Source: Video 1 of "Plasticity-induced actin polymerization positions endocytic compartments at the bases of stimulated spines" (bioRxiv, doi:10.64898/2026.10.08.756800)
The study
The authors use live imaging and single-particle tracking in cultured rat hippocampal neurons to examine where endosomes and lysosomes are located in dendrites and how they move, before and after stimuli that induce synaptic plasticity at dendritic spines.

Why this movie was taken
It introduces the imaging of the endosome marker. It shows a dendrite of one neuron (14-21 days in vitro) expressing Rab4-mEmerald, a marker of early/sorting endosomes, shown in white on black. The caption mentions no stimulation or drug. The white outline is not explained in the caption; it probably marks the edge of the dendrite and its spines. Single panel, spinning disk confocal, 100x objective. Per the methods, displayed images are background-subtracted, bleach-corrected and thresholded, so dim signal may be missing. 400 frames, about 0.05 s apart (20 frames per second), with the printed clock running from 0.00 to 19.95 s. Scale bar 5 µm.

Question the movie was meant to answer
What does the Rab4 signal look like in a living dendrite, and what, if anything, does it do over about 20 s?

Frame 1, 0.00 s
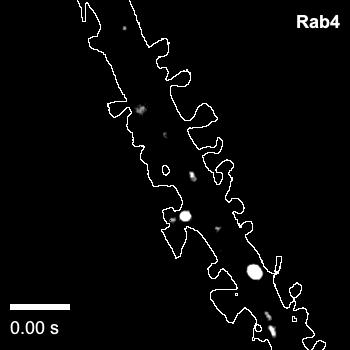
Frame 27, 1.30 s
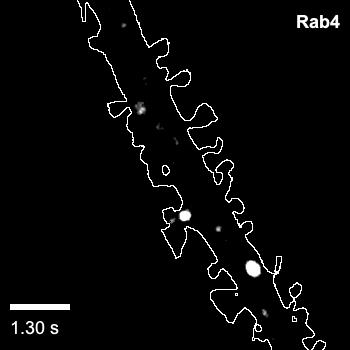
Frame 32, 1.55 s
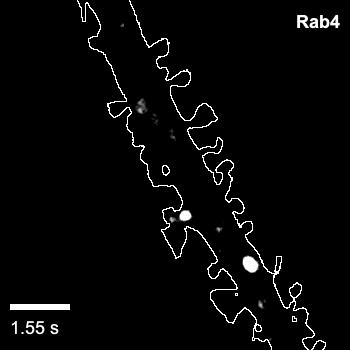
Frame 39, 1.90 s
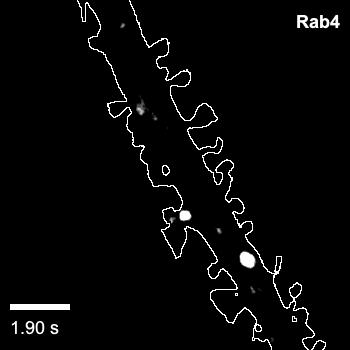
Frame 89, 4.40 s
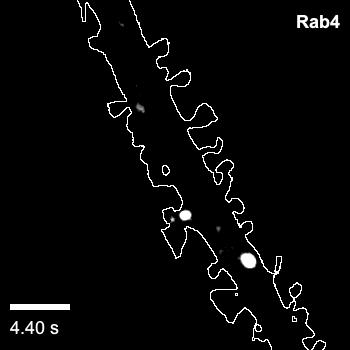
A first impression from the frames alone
The later mid-shaft endosome stalls where the first mid-shaft runner started: a possible round trip to the cluster or a shared stopping site. Seen: at 0.00 s a bright, elongated endosome lies in the mid-shaft, then runs toward the distant cluster and fades near it at about 1.9 s. At about 12.2 s an endosome separates from the cluster region and runs back. It halts at 14.3 s within about 0.3 µm of the 0.00 s position, with similar brightness and elongation, and stays near there until about 18.8 s. Inference: the same endosome may have visited the cluster for about 10 s and returned, which competes with the idea that the cluster shed a new carrier. Otherwise two endosomes used the same stopping site.

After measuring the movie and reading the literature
No evidence that one endosome returned
In one movie of a dendrite, a recycling compartment stopped about 0.3 µm from where another was first seen, but it travelled a separate lane and the first was lost before reaching the cluster, so a there-and-back trip is not shown.

The decisive test, following one endosome across ten unseen seconds, cannot be made in this movie. What follows rests on one event in one dendrite.

The question is whether a Rab4 endosome left a mid-shaft spot, visited a cluster and came back, or whether two endosomes used one stopping place. The endpoints are real. One endosome is at the spot at the start and runs up the shaft. Another comes from beside the cluster at about 12 s, overshoots slightly, and waits four seconds 0.29 µm from that start.

The middle of the story fails. Two endosomes, not one, were heading for the cluster. A dim one was already parked ahead and left first; it is the spot near the cluster at 1.9 s. The bright runner fades and is last found 2.4 µm short. Its path runs about 0.6 µm to one side of the later endosome's path, meeting it only near the stop, while the dim leader's path matches within 0.07 µm. The offset survives correction by three landmarks, and two of two tracks followed out and back kept their lane within 0.16 µm. That favours different endosomes but does not prove it; lane changes happen.

Brightness does not settle identity. At the spot the later endosome has 1.6 times the signal, but each runner changes seven- to tenfold on its own while moving, probably through focus and the display threshold. The threshold could also hide an endosome waiting beside the cluster, where the display shows almost nothing.

A shared stopping site remains possible. The first endosome is recorded at rest for at most 0.1 s, and two others went by without stopping, though 0.5-1.2 µm to the side. A second place was occupied twice, 0.33 µm apart, but random stops would give some pair this close in 48-84% of trials.

My reading (inferred) is two different endosomes in ordinary two-way transport, about 70%. A return of the first is about 15% likely and a return of the leader about 10%. In three other Rab4 movies, pauses were seen in three and this pattern in none.

The paper uses this movie only to introduce trackable puncta. It shows pause-and-run motion in general (Figure S6) and parallel tracks in other dendrites (Figures 1, 2, S3, S4). Stopping and reversing at dendritic actin patches is published for lysosomes. Separate microtubule bundles could explain the lanes, but no cytoskeleton was imaged here. Nothing new is established.

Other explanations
1. A went to the cluster and returned as B (about 15%). For: it headed that way, few bright mobile objects are visible, its fade and B's brightening mirror each other as one object leaving and re-entering focus would. Against: lane offset, no visible arrival, nothing in between.
2. L returned as B (about 10%). For: same lane within 0.07 µm; B passes through L's last place. Against: at y 134-137 L's sum is about 800-3,050 and B's about 5,200-6,400, with the same caution about brightness; L is unseen for about 9 s.
3. B came off the cluster. A possible source within the best reading. For: extension on the cluster's right side at frames 232-240, then a separate spot; cluster signal falls from about 10,100 to 7,440 over frames 221-280. Against: it recovers to about 10,000 by 301-320 and swings as far elsewhere (8,205 to 12,018 earlier). Cannot tell.
4. A shared stopping site (about 25%, compatible with 1-3). For: B settles there for 4 s; another place near (268,315) was occupied twice, 0.33 µm apart, about 8 s apart; the top endosome came back within 0.32-0.49 µm of its rest site. Against: A barely rested; 2 of 2 other endosomes passing the site went by without stopping, though 0.5-0.6 µm (both directions) and about 1.2 µm to the side, so neither is a strict test. No actin or microtubule image exists for this movie.
5. Drift or repeated frames: excluded.

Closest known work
PMC6669925 (opened, passages) is nearest: dendritic lysosomes often stop, reverse or anchor at stable F-actin patches. Same: pauses and reversals at places in the shaft. Differs: lysosomes, many events, actin imaged. Left as new: nothing established; at most a single unproven Rab4 example.
PMC5746200 (opened, passages): oppositely oriented microtubules form separate bundles in dendrites; could explain separate lanes, not tested here.
PMC11326776 (opened, passages): same group; GluA1 vesicles switch between active transport and diffusion.
Not opened, abstracts only: PMC10035078 (dynein and two-way late-endosome motion), PMC10662051 (reversals from opposing motors), PMC7873188 (axonal pauses at microtubule ends), PMC2808209 (Rab4 and GRASP-1).

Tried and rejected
Joining A to the 1.9 s spot: rejected, A and L are visible together. Looking for an object waiting beside the cluster from 3 to 11 s: only traces near threshold. Drift as the cause of the lane offset: landmark shifts are at most 1.3 px for that comparison, the offset about 7 px. Brightness as proof of two endosomes: withdrawn, since A and B each change 7-10 fold by themselves. A single position-dependent focus profile: the B/A ratio runs from about 1.6-1.8 near the site to 6.6 higher up, but A and B were on different lanes, so different focus is not excluded. Top endosome as the source of B: it is seen apart near (158,95) while B appears. The low pair's two passages are 0.32 µm apart; their identity is unknown, so they were not counted as a control.

